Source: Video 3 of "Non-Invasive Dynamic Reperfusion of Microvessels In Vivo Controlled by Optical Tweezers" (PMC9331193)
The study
The authors focus a 1064 nm infrared laser through the ear skin (pinna) of anaesthetised 8-week-old Kunming mice, place the optical trap at a branch point of a microvessel, and test whether it affects the passage of red blood cells (RBCs).

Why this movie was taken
It is the last of a laser off, on, off series at one branching microvessel about 40 µm below the skin surface; here the trap has been turned off again. The text calls the supplying vessel Branch I and the other two Branches II and III, but they are not labelled in the frames shown. Identification rests on file number and text; the figure legend cites S1 for all three conditions. Single panel, greyscale transmitted-light view with no fluorescent marker, 60x water objective, camera 20 frames per second. The printed clock runs from 00:00 to about 03:54, probably seconds and hundredths, since the paper tracks cells over 4 s. Scale bar 5 µm.

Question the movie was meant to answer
With the trap off again, which paths do RBCs take through the junction, and how many enter each branch?

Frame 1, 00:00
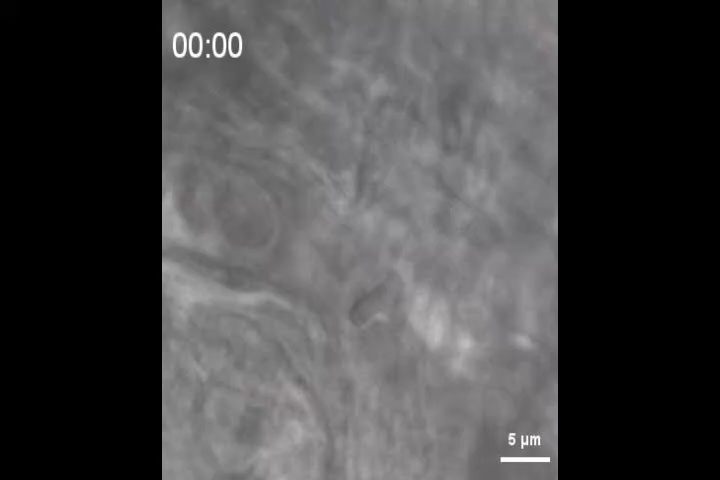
The system is a branch point in the microcirculation of a living mouse's ear skin, where thin endothelial walls confine red cells to channels about as narrow as the cells themselves. Each RBC is a flexible, haemoglobin-filled disc, about 6 µm across in mice, that folds or elongates to pass. In microvessels generally, RBCs divide according to the flow each daughter branch draws, where the cell sits across the stream and how it meets the dividing wall, so small changes in resistance can redirect them. An optical trap adds a local force pulling on passing cells. With the trap off again, this movie asks whether flow alone now sets their paths, and whether any effect of the trap reverses.

At the start, one dark, elongated body, roughly 7 by 2.5 µm, lies obliquely near the middle of the field, next to where a curved boundary, probably vessel wall, bends away. Its size fits an RBC seen edge-on or deformed by the channel. To its left, a rounded profile about 6 µm wide could be an RBC seen face-on or a cell or nucleus in the surrounding tissue; contrast here comes only from absorption and refraction. One still cannot show flow direction, speed or which branch is the supply, so partitioning remains open.

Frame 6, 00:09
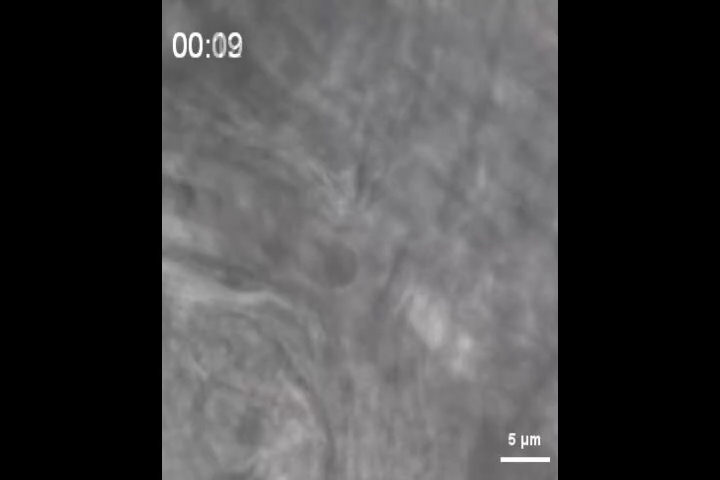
Flow is carrying red cells from the left-hand channel into the junction, so that channel is probably the supply, though it is unlabelled. The rounded profile is gone from its first site. A darker front advances along the channel, and by 00:09 a rounded profile about 4 µm wide sits at the branch point. The clock's last digits count sixtieths of a second, so if this is the same cell it moved about 10 µm in 0.15 s, roughly 0.07 mm/s, which is plausible for a slow capillary. Motion blur and similar neighbours leave identity uncertain. The first note's alternative of a fixed tissue cell or nucleus now looks unlikely.

The elongated body has shifted only about 2 µm, near 0.01 mm/s, while turning steeper and narrower. It stays trackable as one object, so it is probably an RBC rotating edge-on as it lingers near the dividing wall, where opposing streams slow cells. A new dark profile at the channel's far end is probably the next cell arriving. No cell has clearly entered an outlet branch yet.

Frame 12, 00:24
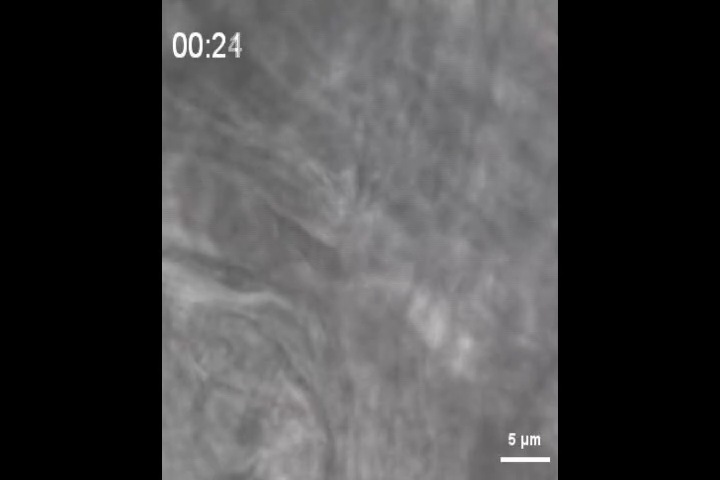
With the trap off, flow alone is moving red cells through the branch point, and one, probably two, have now taken the upper right-hand branch. The elongated body by the dividing wall hooked at 00:12, left the wall, and by 00:18 a broader dark profile lay about 9 µm up that branch, near 0.09 mm/s. It had moved far faster than while it lingered, as expected once one outflow has caught the cell.

The rounded cell behind it spread to about 6 µm and stayed at the junction until about 00:15, perhaps pressed against the dividing wall between two outflows. By 00:21 it had paled and shifted toward the upper branch, and by 00:24 a second, fainter profile lay behind the first one there. It therefore probably followed, although its track is weak; nothing appears in the lower branch.

The next cell came down the left-hand channel as a teardrop, blunt end leading, covering about 13 µm. By 00:24 it has stretched along the upper wall with its tip at the junction, probably drawn out by shear. Fainter profiles follow it, which strengthens the case that this channel is the supply.

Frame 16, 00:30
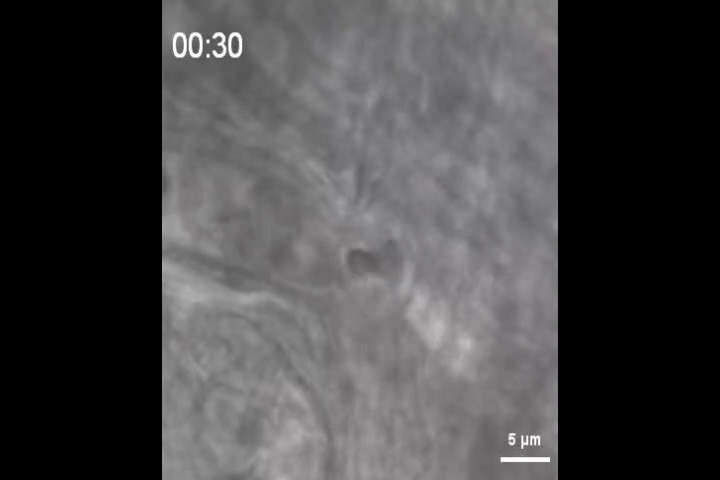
The red cell that was stretched along the upper wall has now entered the junction and is folding, probably as its front slows near the dividing wall while flow keeps pushing its rear. Its rear advances about 9 µm and its front about 6 µm, so the cell shortens from roughly 10 to 6 µm. It also darkens, as expected if folding puts more haemoglobin in the light path, though a change in focus could add to this.

At 00:27 a notch forms along its upper side, and by 00:30 the cell is a two-lobed saddle with its leading lobe turned up toward the upper right-hand branch. That suggests it is being drawn the same way as the earlier cell, but it has not left the junction, so its choice is not yet settled.

Behind it, a rounded profile about 6 µm wide became clear in the left-hand channel at 00:27, then blurred as shadows neared the junction. The supply therefore still delivers cells in close succession.

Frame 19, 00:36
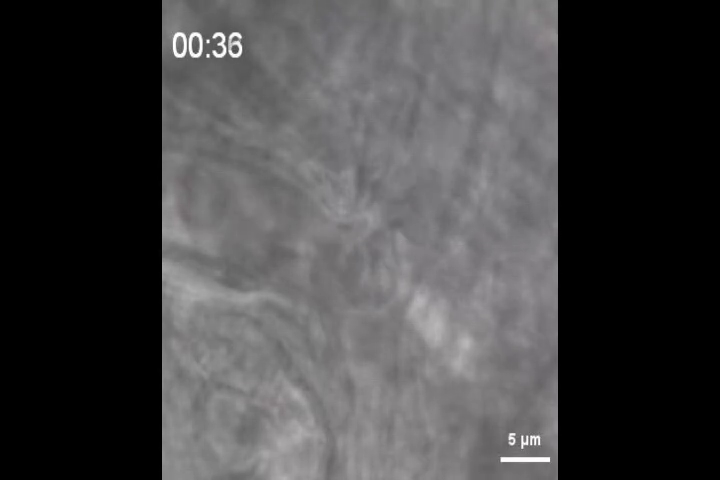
The folded red cell has now probably taken the upper right-hand branch, again while flow alone sets the path. By 00:33 its dark saddle has opened into a thin crescent at the branch entrance, continuous with a fainter, broader profile ahead. By 00:36 that profile lies inside the branch, trailing a small dark tip. The cell advances about 5 µm in 0.05 s, near 0.09 mm/s. The loss of darkness fits a cell unfolding, so that light crosses less haemoglobin, though it may also be leaving focus.

The next cell reaches the junction at 00:33 as a rounded profile and by 00:36 spreads toward the dividing wall, its lower edge hardly moving. It may be slowing between the two outflows, as an earlier cell seemed to; the streaks at its front could be membrane folds or wall. Its branch is undecided. Another rounded cell has appeared upstream in the left-hand channel, so supply continues. No cell has clearly entered the lower branch.

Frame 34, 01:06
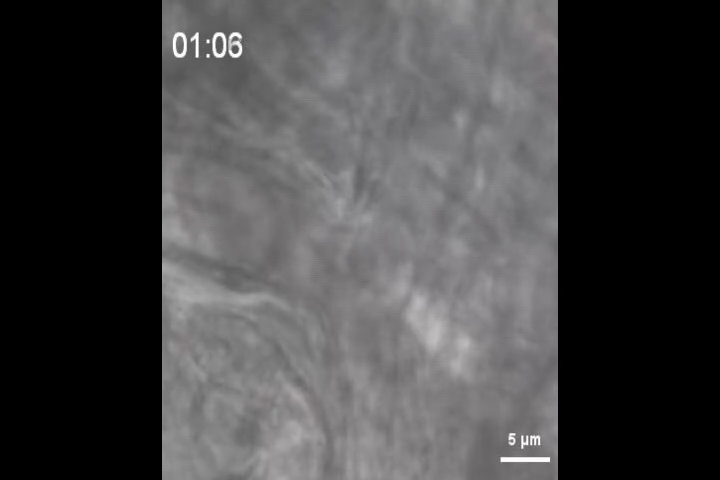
With the trap off, flow sends the red cells of this interval into the upper right-hand branch, and only a slim body leaves by the lower one. The cell spread against the dividing wall lifts away from it by 00:42, lengthens into a pale oval across the upper branch's mouth at 00:45, and is inside by 00:48. It moves near 0.05 mm/s at first, then faster. A dark spindle about 5 µm long rides along its leading edge, either its own folded rim or another cell seen edge-on. A second rounded cell follows through the junction and enters the same branch by 01:00.

As the first cell lifts, a slim body about 3.5 by 1.7 µm is left at the lip of the lower branch. Between 00:45 and 01:06 it drifts about 7 µm inward, near 0.02 mm/s, although its track is faint around 00:51. It is paler and narrower than the red cells elsewhere, so it could be an RBC seen edge-on or a platelet. Its slow pace suggests that the lower outlet draws less flow; in microvessels generally, red cells favour the faster branch.

The left-hand channel keeps supplying cells: one reaches the junction at 01:00 as a dark wedge and by 01:06 has become a pale, rounded profile there, its exit undecided.

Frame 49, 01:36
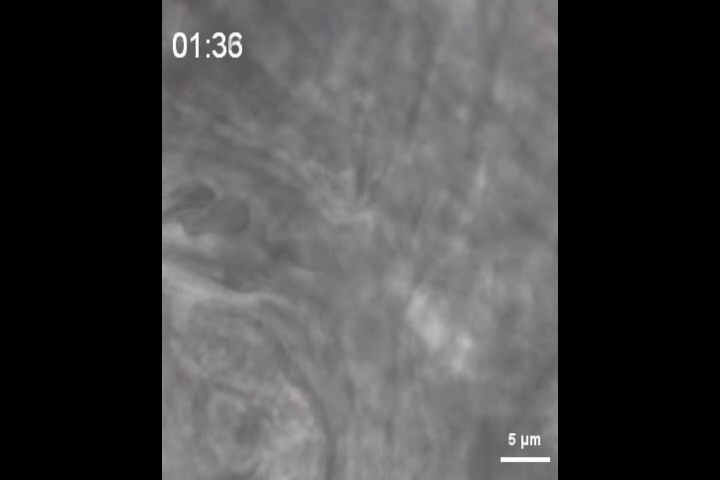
The supply is uneven: red cells reach the junction in bursts, first a lone cell and then a closely packed train. The pale cell left in the junction at 01:06 enters the upper right-hand branch by 01:12. The left-hand channel then holds only a slim body too small for a typical RBC, perhaps a platelet. A red cell enters by 01:12 and at 01:15 is a dark teardrop, blunt end leading, as flow drags on its trailing membrane. By 01:21 it is probably the rounder, paler profile farther along, relaxing as the channel gives it room, although a change in tilt or focus could look similar.

The slim body in the lower branch drifts on by about 7 µm between 01:06 and 01:21, near 0.03 mm/s, so that outlet does carry flow outward, but slowly.

By 01:33 several cells are queued. One, about 7 µm long, stands upright across the junction below the dividing wall, while a folded cell follows. At 01:36 the leader has been drawn into thin streaks at the mouth of the upper branch, so it is probably leaving that way. Behind it, two cells overlap, the front one advancing about 3.5 µm in 0.05 s, near 0.07 mm/s. Such crowding probably reflects faster cells catching slower ones, and it makes counting each branch less certain.

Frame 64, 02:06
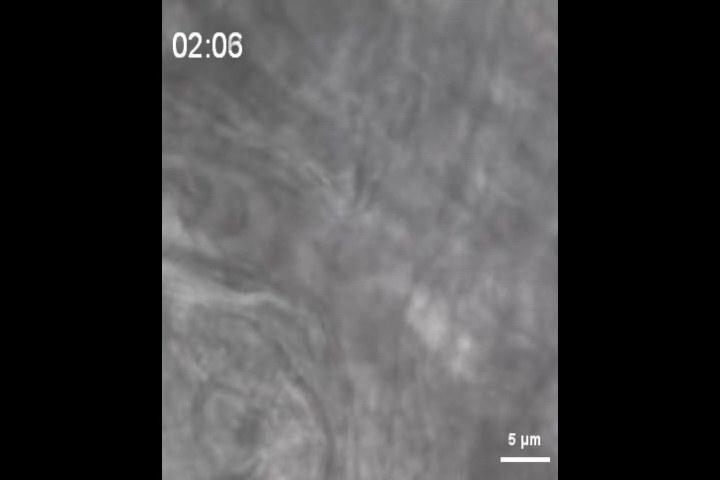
The packed train of red cells clears the junction in about a third of a second, and flow sends every cell of it that can be followed into the upper right-hand branch. By 01:39 its leader is a faint streak inside that branch, the overlapping pair is darker, about 10 µm long, and a curled cell between them sits below the dividing wall. At 01:45 the curled cell is probably the short spindle turned edge-on at the upper branch's mouth, and by 01:48 it is inside. One of the pair now leads with a blunt head and trails a thin tail beneath its flatter neighbour, so the cells seem to be sliding past one another and being sheared apart.

Through 01:51–01:57 a broad profile fills the upper branch's entrance, and by 02:00 a long, tapered body about 14 µm long lies inside it. That is more than twice the width of a mouse RBC, so it is more likely the pair drawn out end to end than one stretched cell. By 02:06 only a faint curved outline remains there. Nothing as wide or dark as a red cell enters the lower branch.

The left-hand channel empties behind the train, then delivers a cell at 02:00 and at least two profiles by 02:06, supporting supply in bursts.

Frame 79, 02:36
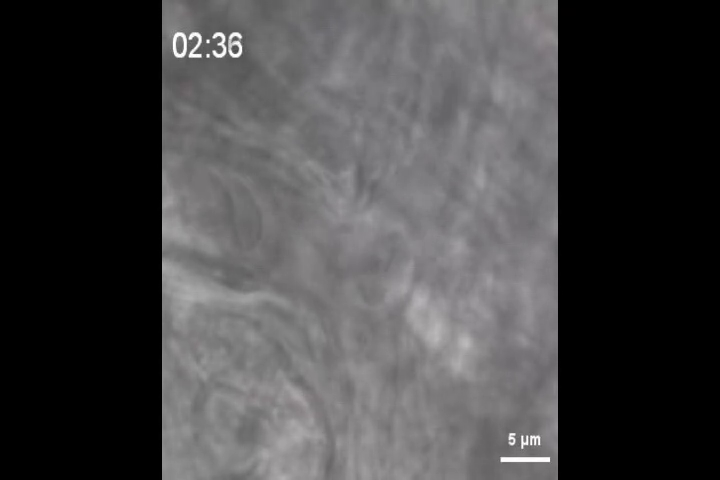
With the trap still off, flow pushes a second train of red cells through the junction, and its first two cells probably take the upper right-hand branch. By 02:15 three cells are in single file. The leader, about 5 µm wide, is cupped, with its convex side forward. In capillaries generally, faster flow along the midline bends cells into parachutes, or into lopsided slippers when they travel off-centre. Behind it is an oblique, elongated cell. The third, small and rounded at 02:15, is probably the blunt slug about 6.5 by 4 µm at 02:21, although the clock digits overlap there, so neighbouring moments may be blended.

At 02:21 the leader stands upright against the dividing wall, and by 02:27 it is a dark profile inside the upper branch. The oblique cell follows it through the junction and lies in that branch by 02:33, while the slug has curled in the junction. By 02:36 the second cell is about 5 µm farther along, more than the 3 µm advance of an edge-on cell upstream, perhaps because that branch is narrower. The curled cell spreads and pales, its exit undecided. No red cell enters the lower branch.

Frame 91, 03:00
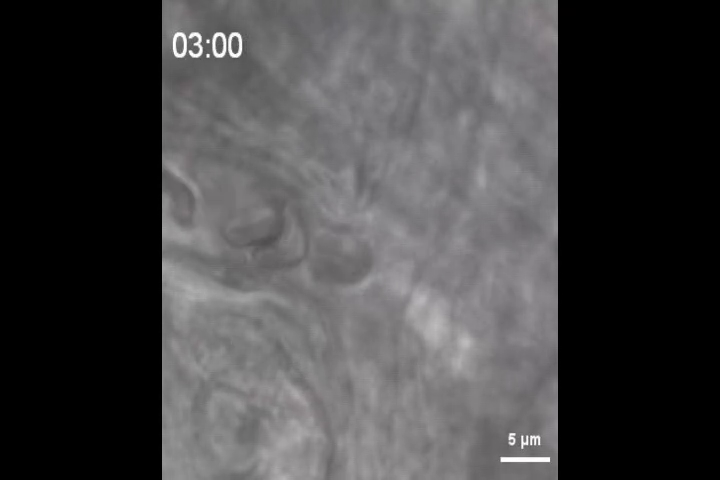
Flow is carrying a third train of red cells into the junction, while the cells ahead probably leave by the upper right-hand branch. The pale cell left undecided at 02:36 is gone from the junction by 02:39, when a dark profile appears at that branch's mouth, so it probably went that way.

The edge-on cell advances about 4 µm by 02:39, near 0.08 mm/s. It then looks rounder and about 5 µm wide, perhaps turning face-on as the junction widens, and by 02:48 it has reached the dividing wall. It does not linger there: it keeps its pace and by 02:51 is already at the mouth of the upper branch. By 02:54 a faint curved outline lies inside that branch, and it has faded by 03:00. No red cell enters the lower branch.

The channel behind is sparse, then crowded. By 03:00 a rounded cell about 6 µm wide leads at the junction. A folded profile nested behind a cupped rim follows closely, either two overlapping cells or one strongly bent one, and another cell is entering upstream.

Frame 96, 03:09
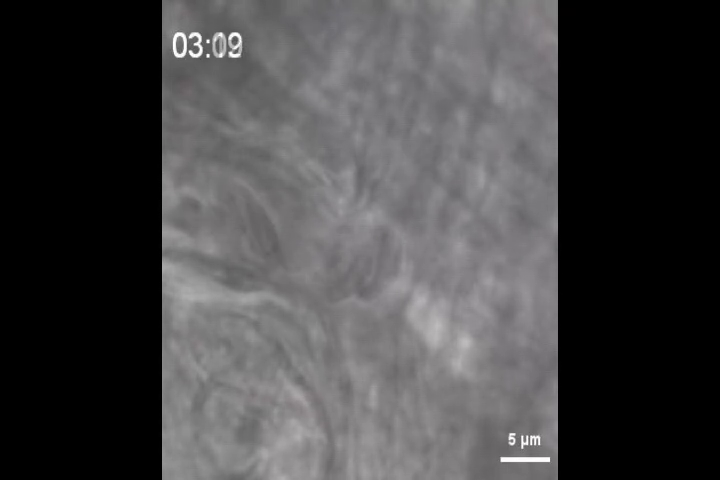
The third train is now being pressed into the branch point, where the packed red cells lose their tight folds and spread as the stream widens and divides, and its leader probably leaves by the upper right-hand branch. The rounded leader fades by 03:03, and by 03:06–03:09 a pale, elongated profile stretches from the junction about 8 µm into that branch, with nothing in the lower one. The folded profile and cupped rim behind it advance together, about 8 µm in the first 0.1 s, near 0.08 mm/s. By 03:09 they have become a pale, streaked patch about 8 µm across near the dividing wall. That is wider than a single mouse RBC, which favours two overlapping cells over one bent cell, although overlapping clock digits mean neighbouring moments may be blended.

Upstream, the entering cell becomes an oblique tongue about 7 µm long, then a thin spindle, probably turning edge-on to the viewer. It keeps nearly the same pace, near 0.07 mm/s, so the train stays close. Another cell follows.

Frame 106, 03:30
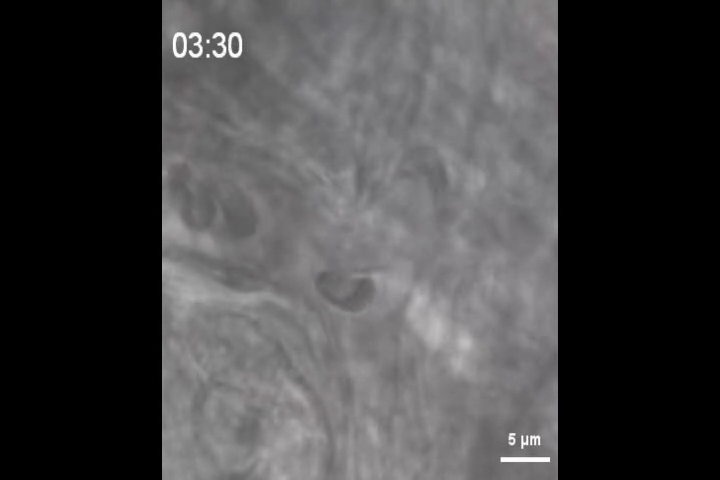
With the trap off, flow carries most of the third train into the upper right-hand branch, while its last cell drifts to the lip of the lower one, its path still open. By 03:15 the leader is far up the upper branch, and the broad patch has given way to two separate dark profiles behind it, one inside the branch and one at its mouth, which strengthens the reading of two overlapping cells being pulled apart.

The spindle behind becomes a teardrop with a blunt leading end and a forked, probably creased tail, moving near 0.07 mm/s. It broadens in the junction by 03:21. By 03:30 a hooked profile with its convex side forward lies in the upper branch, probably this cell bent by the faster midstream.

The next, folded cell follows the channel's lower side, pales by 03:21, and by 03:30 is probably the dark cup about 6 µm wide beside the lower branch's mouth. Travelling along that wall may have carried it to the edge between the two outflows, where it could be drawn either way. Another tightly packed group, including at least two cells, is arriving upstream.

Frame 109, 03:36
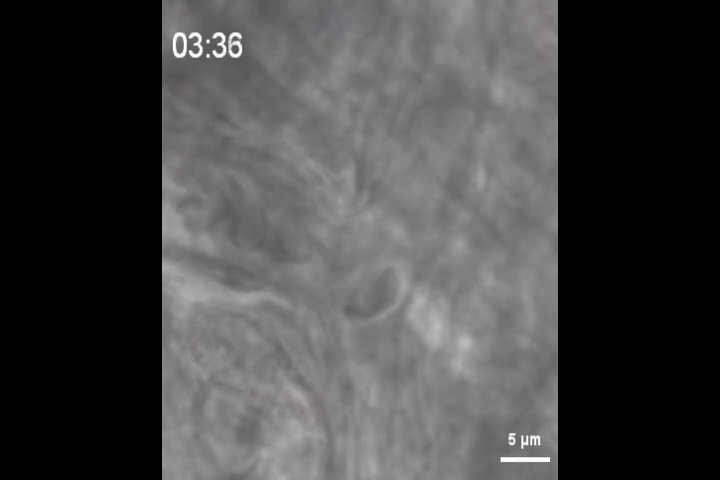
The red cell beside the lower branch's mouth is turning as it slows, probably because the two outflows pull on different parts of it. It shifts only about 3 µm in 0.1 s, near 0.03 mm/s, and almost entirely across that mouth, hardly into it. Its upward-facing cup looks more closed at 03:33. By 03:36 its convex side faces the wall opposite the supply, and its leading limb points toward the upper right-hand branch, although its path is still undecided.

The lower outlet is not shut. A tiny refractile body, about 2.3 by 1 µm and perhaps a platelet, moves outward along it near 0.03 mm/s, roughly half the pace of red cells in the upper branch. The weaker pull of that outlet may be why the cell turns away from it.

The hooked cell has left its place in the upper branch by 03:33. A faint patch farther along at 03:36 is probably that cell, carried onward and out of focus.

Upstream, the packed pair spreads into paler, overlapping profiles, with its front advancing about 6 µm, near 0.06 mm/s. These cells are gaining on the slower one, which shows how crowding can build at the branch point.

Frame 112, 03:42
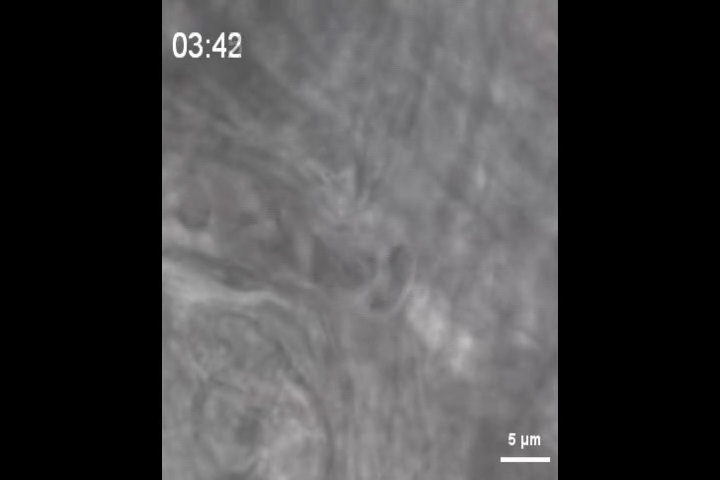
With the trap still off, flow is now drawing the cupped red cell away from the lower branch's mouth and toward the upper right-hand branch. It moves only about 3 µm in 0.1 s, roughly 0.03 mm/s, but its whole body rises as it steepens and narrows into a crescent along the wall opposite the supply. It has not yet left the junction.

The packed pair behind it resolves by 03:39 into two rounded cells with a pale gap between them, probably plasma, which supports reading it as two cells. The front cell elongates into a wedge about 6 µm long, and its leading edge advances about 6 µm, near 0.06 mm/s. It now almost touches the slow crescent, and may be pushing plasma against it and helping it turn. The second cell lags and pales, while another rounded profile appears upstream, so supply continues. The refractile body has left the view down the lower branch, but no red cell has entered it.

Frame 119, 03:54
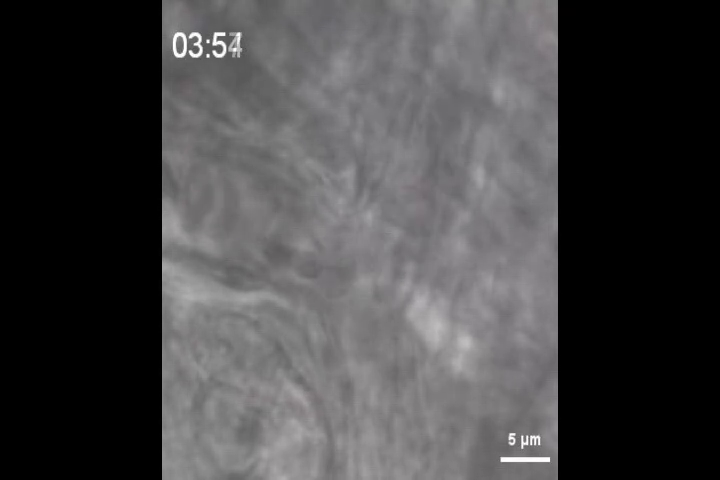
With the trap still off, flow now releases the slow crescent into the upper right-hand branch. It arches over at that branch's mouth by 03:45. By 03:48 a blunt head lies inside, trailing a thin, curved tail toward the junction, about 10 µm in all. The head lies roughly 8 µm beyond the crescent's former place, near 0.08 mm/s, so the outflow probably caught its leading end and stretched the cell; a second cell overlapping the tail is possible.

The wedge behind rounds to about 5 µm, and by 03:48 two profiles press together at the junction, separated by a pale line. By 03:54 a pale, nearly continuous column about 19 µm long runs from the junction up the upper branch. That is too long for the released cell alone, so at least one of the pair has probably followed it and the other is at the mouth. The lingering cell therefore held its followers up without diverting them. More cells are arriving upstream.

Overall, flow overwhelmingly favours the upper branch: roughly twenty red cells enter it, and no clear red cell enters the lower one, which passes only small or slim bodies. Exact counts remain approximate because cells overlap and fade.

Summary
Flow drives flexible red cells along a narrow channel in the mouse ear to a branch point with two outlets. With the trap off, the left-hand channel acts as the supply throughout the roughly 4 s recording. Cells mostly move near 0.06–0.09 mm/s, but two linger at the lip of the lower branch at 0.01–0.03 mm/s, one at the start and one from about 03:27 to 03:42, before both turn into the upper right-hand branch. Cells fold or cup as they meet diverging flow, then stretch, turn or unfold as the outflow takes them: a folded cell probably entered the upper branch by 00:36.

Supply was uneven, with packed trains reaching the junction around 01:33, 02:15 and 03:00, and sparser stretches between them. All the red cells that could be followed to an exit went to the upper branch. The lower branch passed a slim body from 00:45 to 01:21, either an edge-on red cell or a platelet, and a tiny refractile body seen until about 03:39. Both moved at about 0.03 mm/s or less, so that outlet probably drew less flow. More cells were arriving at 03:54.

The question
Red cells enter from the left-hand channel, probably Branch I, and leave almost entirely by the upper right-hand branch. I count roughly twenty probable upper entries (around 00:18, 00:24, 00:36, 00:48, 01:00, 01:12, 01:36, 01:48, two by 02:00, 02:27, 02:33, 02:39, 02:54, three from 03:06 to 03:18, 03:27, 03:48 and at least one by 03:54). No clear red cell enters the lower branch; the slim body would make it one at most. The upper count may be off by a few because cells overlap, blur and fade. Which outlet is Branch II or III is unknown.

The companion recordings of the same junction put this in context. In the first recording, without a trap, most traffic also used the upper branch, with at least one clear red cell passing slowly down the lower. With the trap marker shown at the lower branch's mouth, red cells filled and moved down the lower branch throughout. In this last recording the lower branch is nearly empty again, so the diversion reversed with the trap off. One junction, about 4 s per state and a denser supply during trapping leave the size of the effect uncertain.

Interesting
First, two cells lingered at the lip of the lower branch, and the later one let those behind catch up, yet its followers still went to the upper branch. In living mice, lingering cells alter partitioning and leave gaps in the stream, and stiffened cells linger less (PMC13351919); a microfluidic study found no local effect on partitioning (PMC11480766). I am sure of the slowing, unsure of any effect here. Track many cells at a higher frame rate, with labelled plasma to map flow, and compare each follower's path with and without a lingering cell ahead.

Second, cells came in trains separated by gaps. This could reflect cells catching slower ones, lingering at a junction upstream, uneven splitting, or pulsatile flow. The bunching is clear, its cause is not. Record upstream for longer, alongside heartbeat and breathing.

Third, the lower outlet carries small bodies but hardly any red cells with the trap off, while the trap can fill it. Perhaps its flow is only just too weak to win red cells, so a small local force tips the balance. The contrast is clear, the mechanism is a guess. Measure plasma speed in both outlets with tracer beads while stepping the laser power up and down.

